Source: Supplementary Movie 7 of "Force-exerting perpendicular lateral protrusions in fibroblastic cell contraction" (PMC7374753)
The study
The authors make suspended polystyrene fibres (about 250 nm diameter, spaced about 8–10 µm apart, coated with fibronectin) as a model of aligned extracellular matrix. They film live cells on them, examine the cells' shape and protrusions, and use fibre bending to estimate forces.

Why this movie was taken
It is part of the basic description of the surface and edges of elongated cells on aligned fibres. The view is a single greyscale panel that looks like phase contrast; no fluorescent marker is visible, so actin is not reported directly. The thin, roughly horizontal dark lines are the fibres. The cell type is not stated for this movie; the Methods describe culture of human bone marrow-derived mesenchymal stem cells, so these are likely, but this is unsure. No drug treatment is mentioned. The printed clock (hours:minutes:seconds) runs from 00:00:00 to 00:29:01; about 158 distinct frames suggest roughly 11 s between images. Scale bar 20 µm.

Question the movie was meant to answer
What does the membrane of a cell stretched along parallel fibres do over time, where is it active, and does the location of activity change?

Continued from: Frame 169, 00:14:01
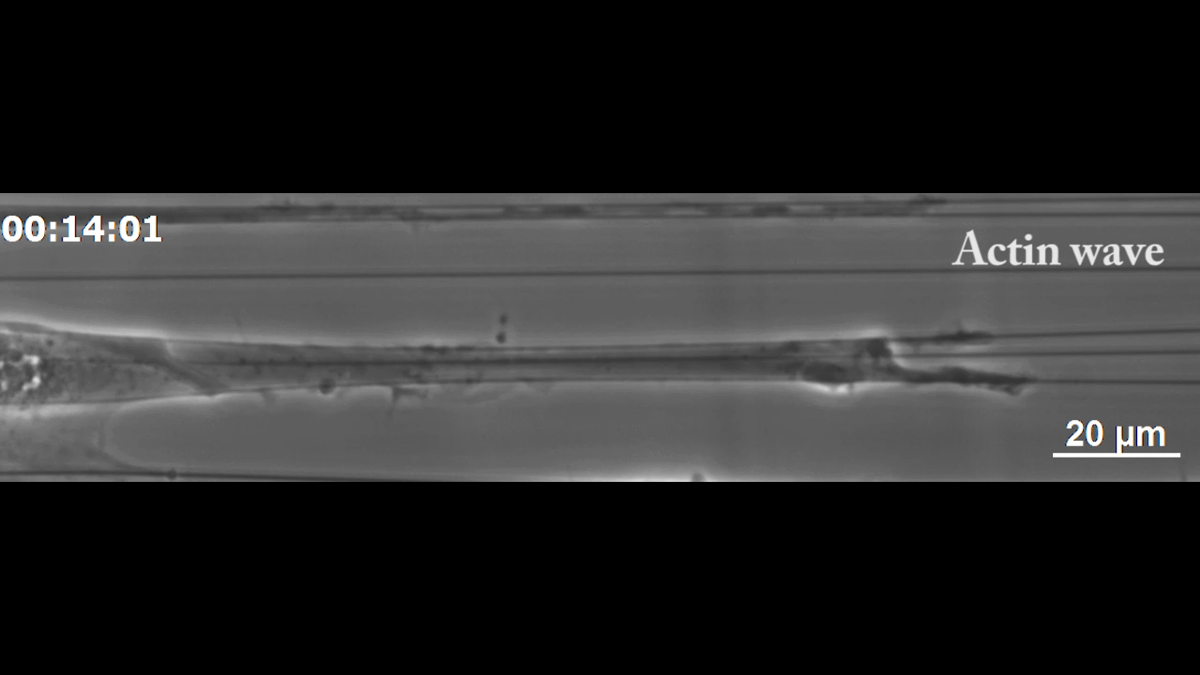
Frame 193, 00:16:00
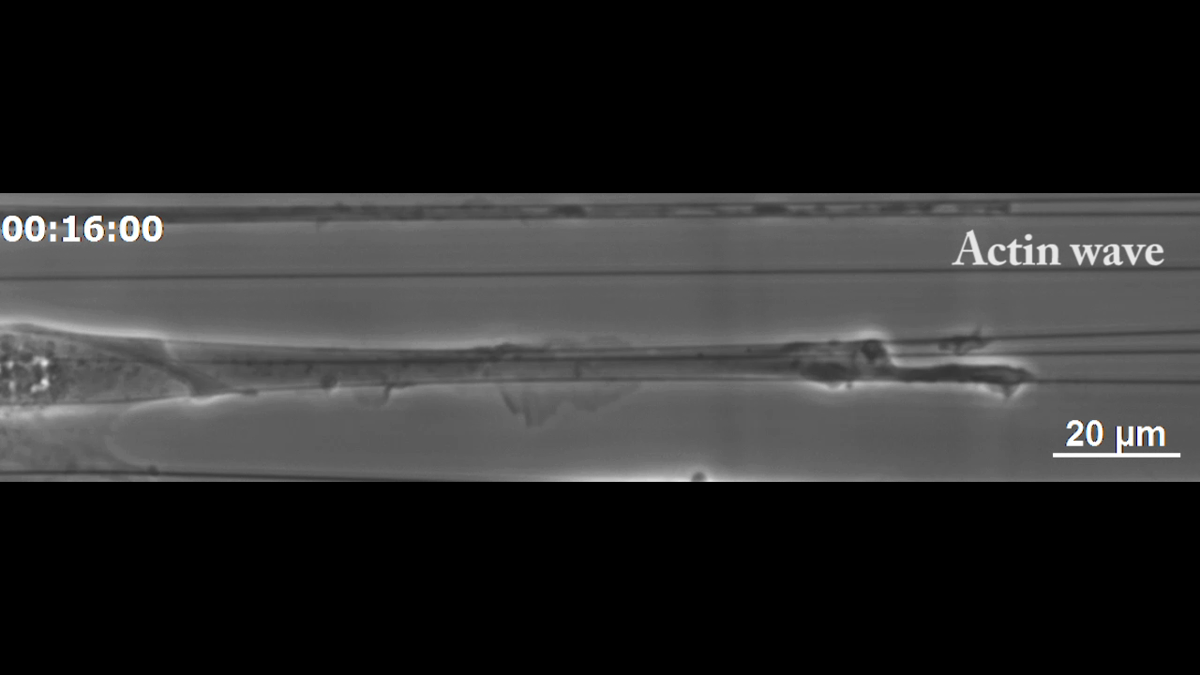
The cell has stalled at its end and put its protrusive effort back into the flanks of the process. The lower arm gains less than 1 µm but thickens into a dense rod, with a small pointed fin below its tip, probably as cytoplasm fills the arm and leading-edge membrane spreads off the fibre. The upper arm fails to consolidate. It loses its thick link to the knot, and a clump about 8 µm long remains roughly 7 µm away, touching the middle fibre. A thread too thin to see may still join them.

Midway, a looped veil rises from the upper edge by 00:15:01, with fainter sheets on both flanks tipward of it. A minute later the loop has flattened, and a pleated sheet about 23 µm long reaches roughly 6 µm below the lower fibre, opposite a smaller upper fringe. Matching sheets along one stretch favour wrapping membrane. The activity lies 10–20 µm closer to the tip, so this burst may be a second ruffle setting out tipward.

The last beads of the tether have gone after being drawn to the process edge, probably taken back into the cell. The body keeps following: its web advances another 2 µm while the end stands still.

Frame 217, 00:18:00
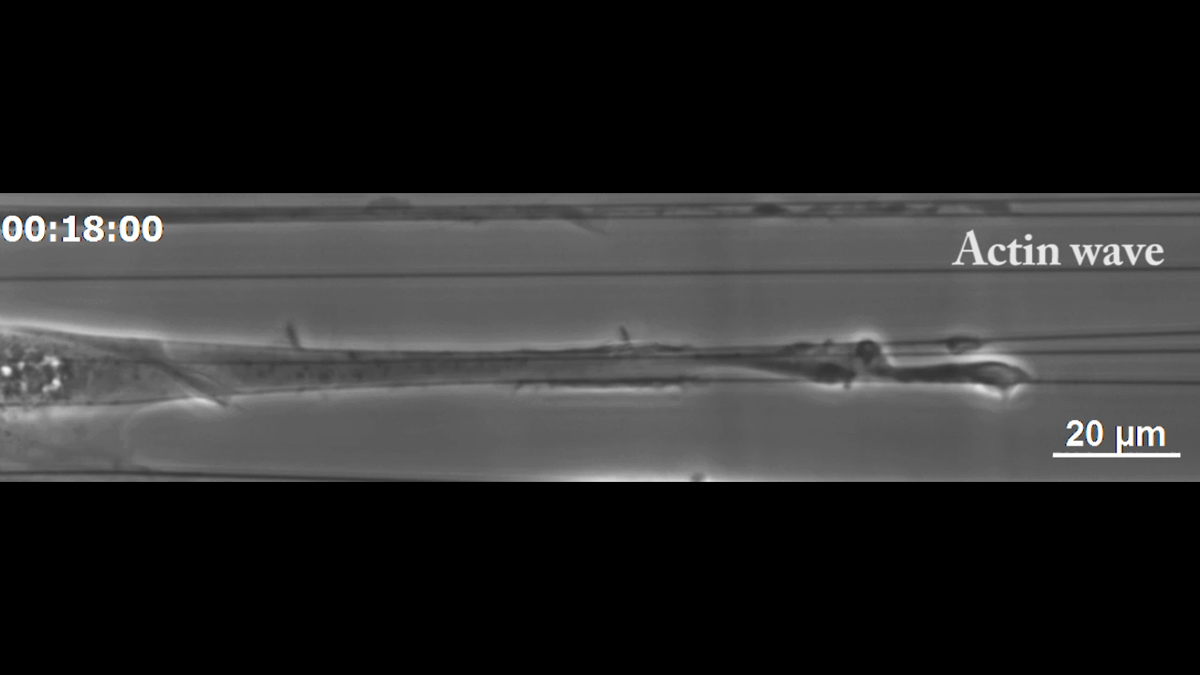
The cell is packing its flank sheets back against the fibres while its end stays stalled. By 00:17:00 the broad lower sheet has shrunk to a fringe of about 3 µm, and a looped veil with a dark rib rises about 5 µm opposite it, roughly 10 µm tipward of the sheet's tallest pleat. A minute later the loop is down to a short spike, and a dense, straight band about 26 µm long lines the lower edge. Its bright halo suggests thickness, as if folded membrane and actin had piled along the fibre. This side-switch with a tipward shift fits a wrapping, advancing ruffle, though regrowth is equally possible.

Nearer the body, a new spike stands about 4 µm above the upper edge, and the oblique fold again passes the lower edge, so ruffling also continues well behind.

The lower arm gains no length, but its fin rounds into a smooth bulb. The upper clump also compacts, probably because tension is relaxing there and its membrane is failing to spread.

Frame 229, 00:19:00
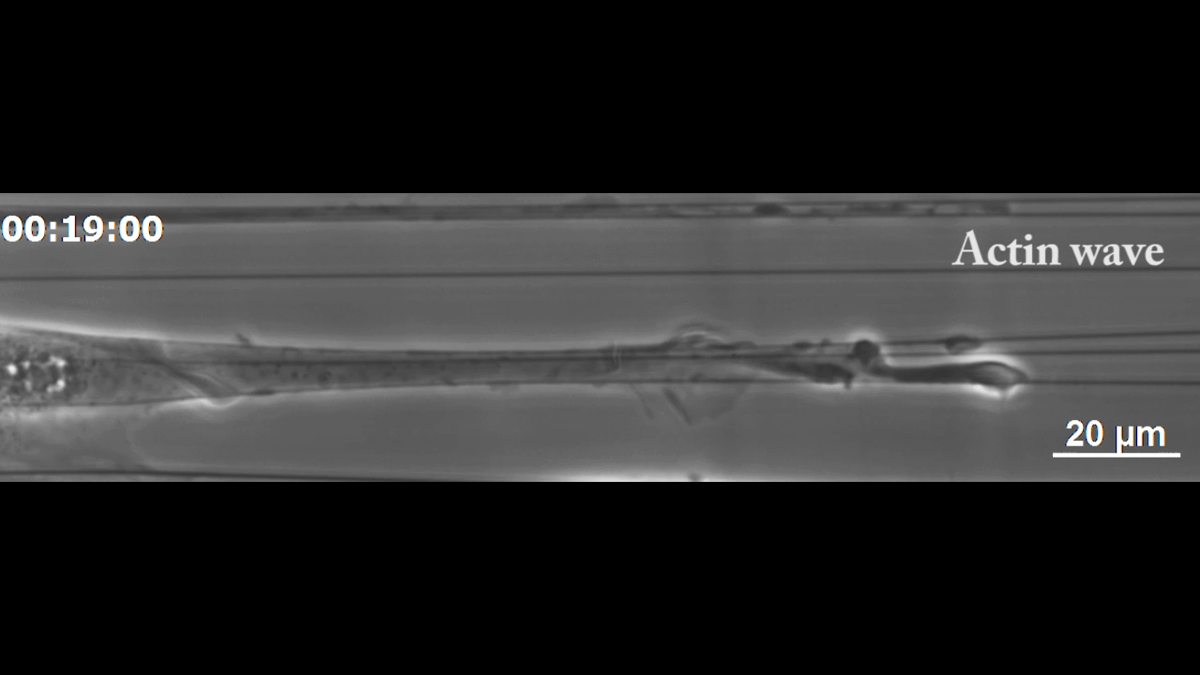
The cell has reopened its flank membrane closer to the tip, within one minute. The dense band along the lower edge has dispersed, and a thin, roughly triangular sheet with two oblique ribs now reaches about 7 µm below the lower fibre, centred some 14 µm tipward of the old band. A looped veil about 4 µm high has risen opposite it, while the nearby upper spike has gone and a small fold lies across the process. Activity on both flanks of the same stretch strengthens the case for a wrapping ruffle moving tipward, perhaps driven by renewed actin branching, though collapse and fresh growth remain possible. The faint margin joining the longer rib to the process suggests that it stiffens or folds a sheet and is not a free spike.

Nearer the body, the upper spike gives way to a small tuft about 8 µm bodyward, so not all activity shifts toward the tip. The lower arm and upper clump barely change, so the end remains stalled.

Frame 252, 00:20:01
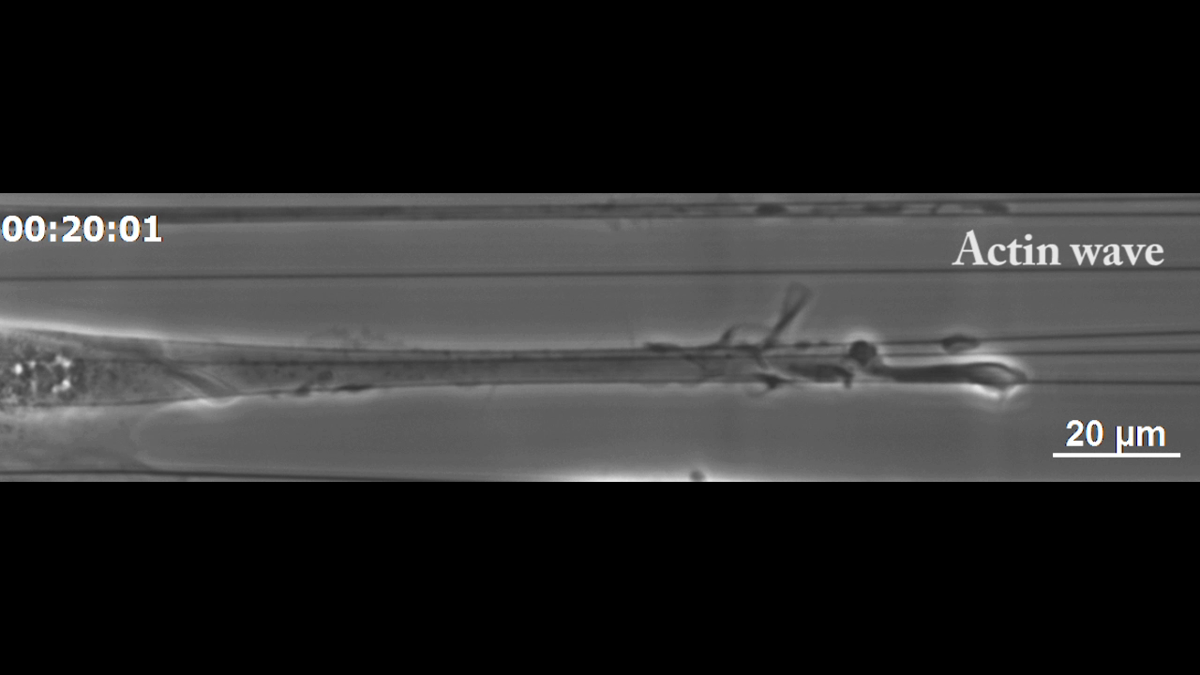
The cell has carried its front ruffle another 8–11 µm toward the tip and thrown it mainly to the upper side. The triangular lower sheet is gone, leaving a dense clump on the lower fibre with a small curled fringe. Opposite it, a fin slanting tipward now rises about 9 µm above the upper fibre, beside a lower looped veil. The fin's dark ribs diverge with paler material between them, suggesting a sheet folded or stiffened by bundled actin. Oblique folds cross the process between the two flanks, again favouring wrapping membrane, although collapse and regrowth within the minute remain possible.

Well behind, the small upper tuft has given way to a faint veil about 15 µm long, with dense folds along the lower edge, centred roughly 15 µm tipward of the tuft. This may be a second ruffle some 65 µm behind the first, which would fit repeated tipward bursts. The stalled arm and upper clump hold still, so the front ruffle has yet to reach or renew the end.

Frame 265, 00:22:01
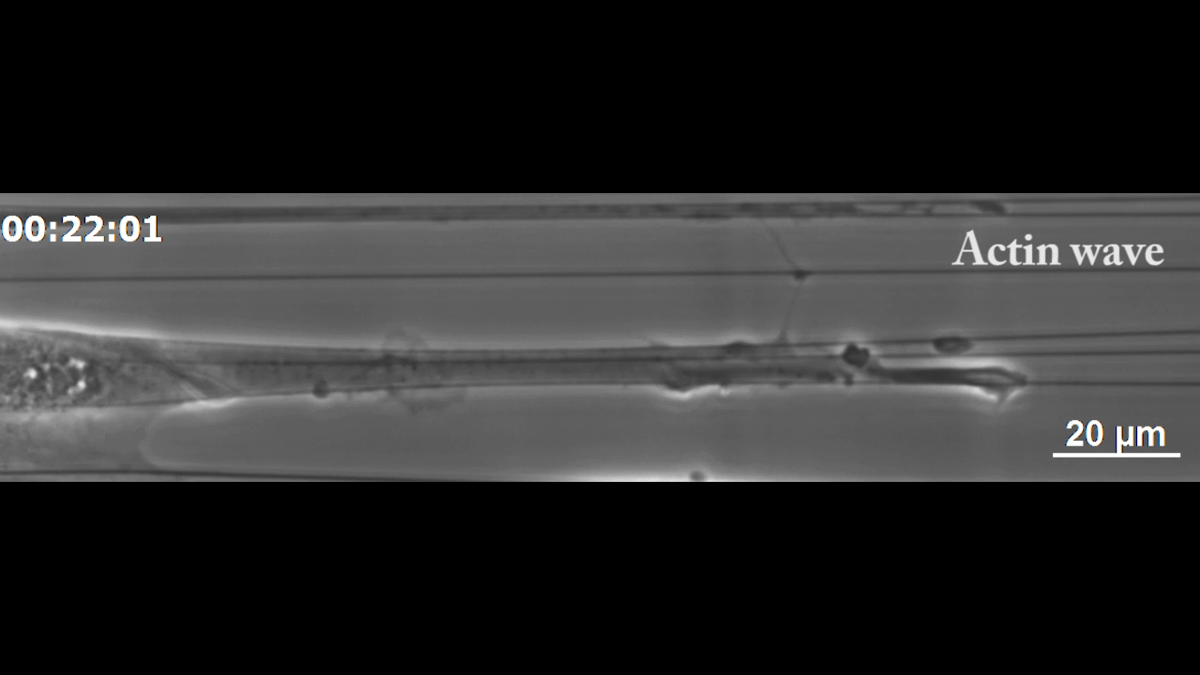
The cell has converted its slanting upper fin into a thin thread that bridges the gap. By 00:21:01 the thread reaches the bare fibre about 11 µm away and continues about 7 µm beyond it, toward the neighbouring cell. A minute later it bends sharply at a dark node on that fibre. The kink suggests it is pinned there, probably by an integrin adhesion on fibronectin, so this protrusion has found something to grip where the sheets had not. It matches what the study calls a twine: ruffle membrane that condenses into a dense thread and then engages a neighbouring fibre. Another movie from the study shows a ruffle's ribs separating into such threads within about half a minute, so this change could easily fit between two views.

The rest of the front ruffle has folded in: the clump on the lower fibre gives way to a dense band and triangular fold, then a thick patch about 12 µm bodyward. It therefore has not continued to the tip, which remains stalled.

Well behind, a 6 µm rib below the lower edge shrinks to a knot, while thin veils open on both flanks about 10–15 µm tipward, joined by folds across the process. This supports a second tipward, wrapping ruffle, though regrowth remains possible.

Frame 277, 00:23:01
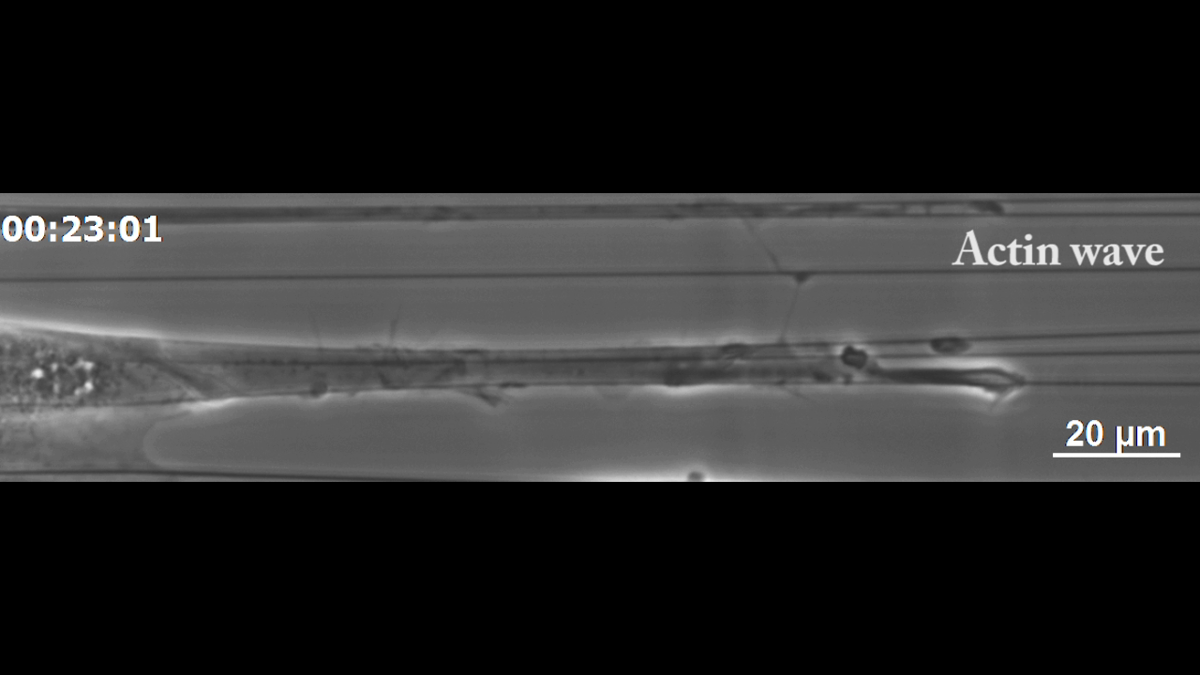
The cell continues its rear burst of ruffling, shifting it tipward while folding in the sheets it had just opened. The broad veil below the lower fibre is gone, and a compact fin about 3 µm deep now stands roughly 10 µm closer to the tip. A dense fold inside the process and a dark patch on the upper edge lie near the fin, so one membrane fold may wrap obliquely around the process. This strengthens the case for a second tipward ruffle, though collapse and regrowth within the minute remain possible. The upper veil has been replaced by a thin spike about 4–5 µm high, perhaps its remaining actin rib, and another spike stands about 12 µm bodyward.

The front ruffle stays folded in: its thick patch keeps its density but now lies within the process, with only faint projections left below the lower fibre. The packed membrane and actin have therefore not yet dispersed.

The twine's node stays fixed while its far segment straightens and swings bodyward, now meeting the bare fibre about 3 µm from the node. The node looks like the adhesion, with the part beyond it free to shift. The end remains stalled.

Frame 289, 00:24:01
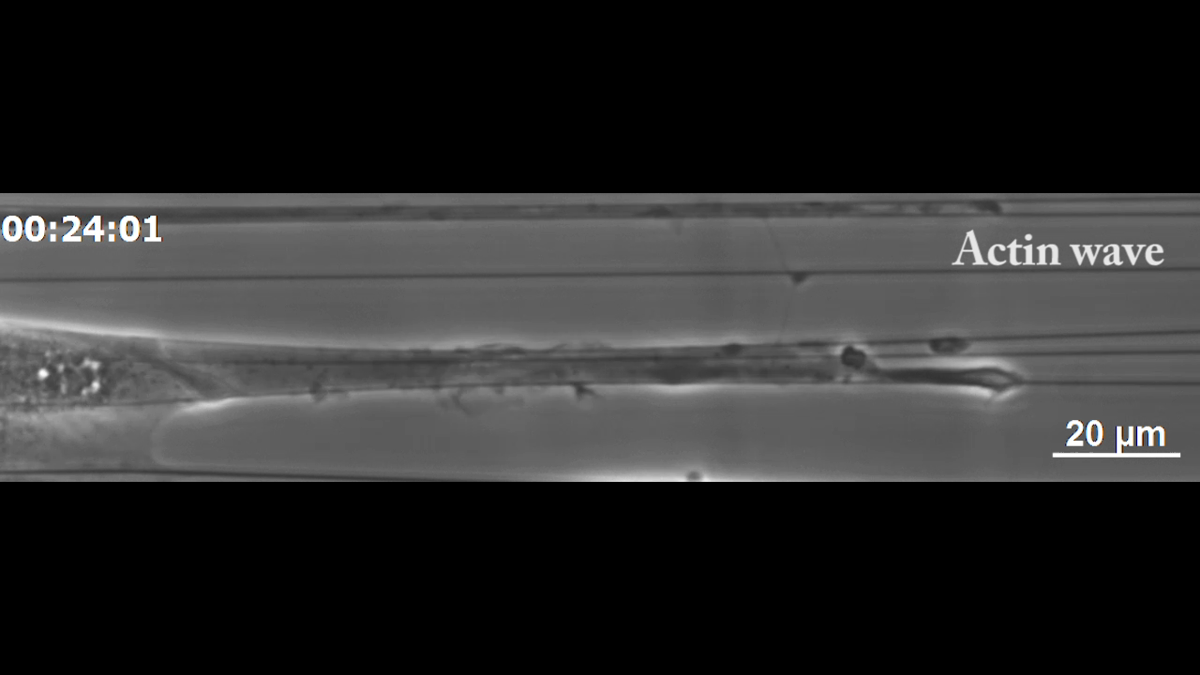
The cell continues its rear burst and broadens it on both flanks, with the leading part again nearer the tip. The compact lower fin is gone, and a small branched fin about 2 µm deep now stands some 15 µm tipward. A faint curved rib and scraps of thin sheet trail behind it. Opposite, low looped veils line about 25 µm of the upper edge, while the two spikes further back have disappeared, probably folded in. Paired activity with faint folds across the process still favours a wrapping ruffle moving tipward, although the trailing membrane shows that the burst does not shift as one compact front, and regrowth remains possible.

The folded front ruffle remains as a dense patch inside the process, broadening only slightly. The twine's node holds, but both segments are fainter and the far one has swung tipward, so it looks weakly anchored beyond the node. The end is still stalled, while the web beside the body edges about 1 µm tipward. This continues a steady advance shared by the body's granules, which suggests that the whole body is being drawn along the fibres and not just its edge spreading.

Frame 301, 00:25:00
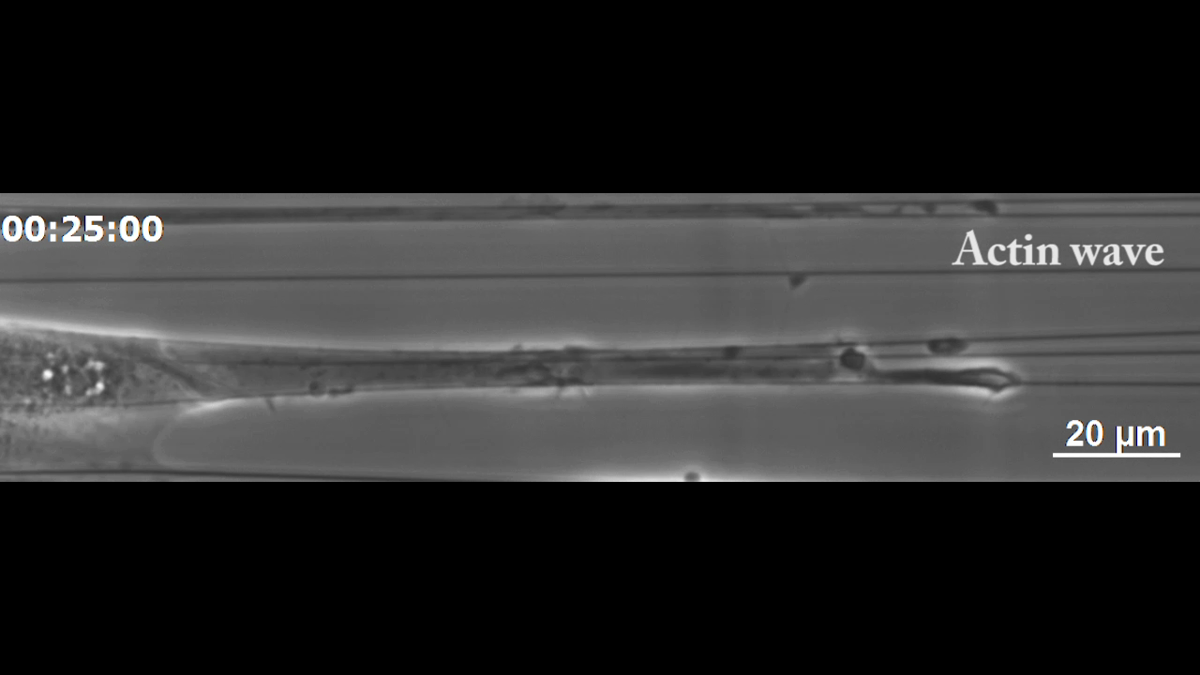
The cell is now folding its rear burst inward, and this time the leading edge of the burst has not moved tipward. The trailing rib and scraps of sheet below the lower fibre are gone, and the branched fin is reduced to two thin spikes about 2 µm long at nearly the same place. Most of the upper veils have collapsed to a small tuft and a low patch. Between them, a dense fold about 10 µm long now lies within the process and slants to the lower spikes. This is probably membrane and actin drawn back onto the cell, and its oblique path again suits wrapping, but the pause weakens the idea of steady travel. Further tipward, the dense patch left by the front ruffle begins to fade, probably as its packed material disperses.

Some 45 µm bodyward, a new oblique spike and small folds mark the lower edge, possibly the start of a third burst.

The twine has thinned further on both sides of its node, but a faint line still runs from the node to the process and another beyond the bare fibre. It has therefore probably not broken, and the node is still tied to the cell. The end gains no length.

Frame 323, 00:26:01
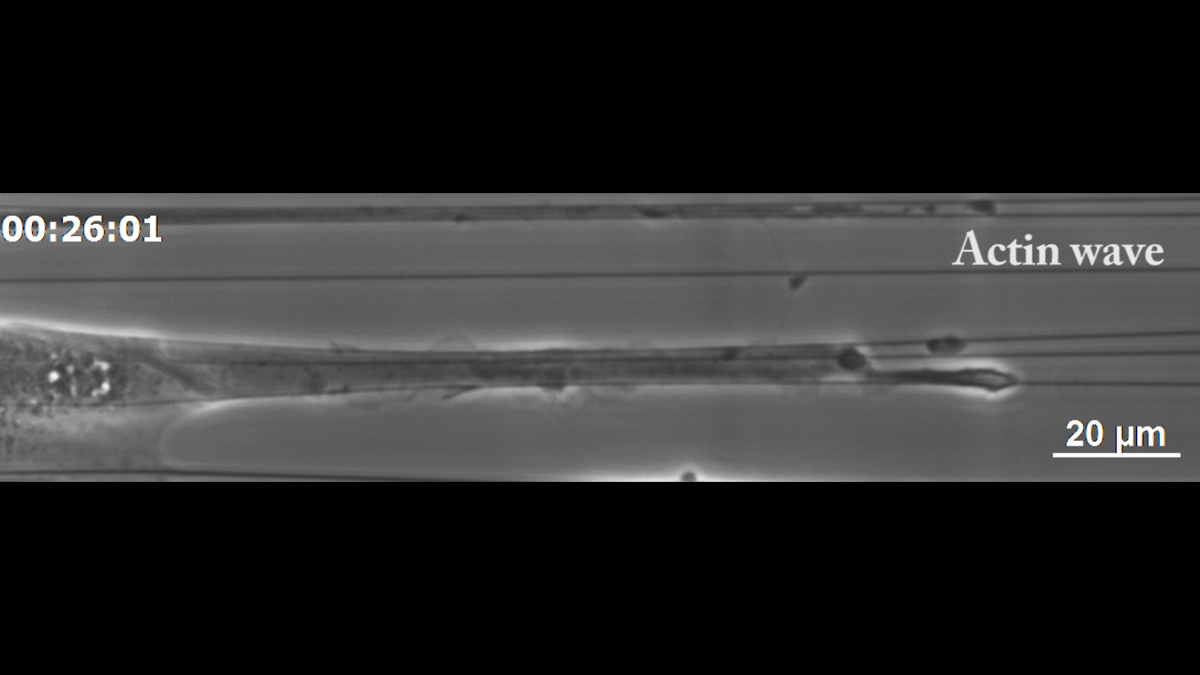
The cell reopens thin membrane at the front of its stalled second burst while a third burst gathers behind it. Where two short spikes hung below the lower fibre, a faint, ribbed sheet now reaches about 4 µm into the gap, beside a dense lump on the lower edge. A pale curved fold runs from this sheet into the process, again suggesting wrapping membrane. The burst gains only a few micrometres toward the tip, so this is renewed protrusion more than clear travel. The upper tuft and patch have folded in, and the dense fold inside the process has spread into a broader patch, probably withdrawn membrane and actin dispersing.

Bodyward, the spike and small folds have given way to faint lower sheets and an oblique rib some 15–20 µm closer to the tip, with a low veil opposite the rib. This supports a third tipward ruffle, although fresh growth within the minute remains possible.

At the end, a clear slot beside the knot has lengthened to nearly 6 µm along the lower fibre, perhaps as cytoplasm thins there, and a small faint sheet hangs below the base of the arm. The arm's tip has slipped back by about half a micrometre, so its outer grip may be starting to yield. The twine remains as a faint line on both sides of its node.

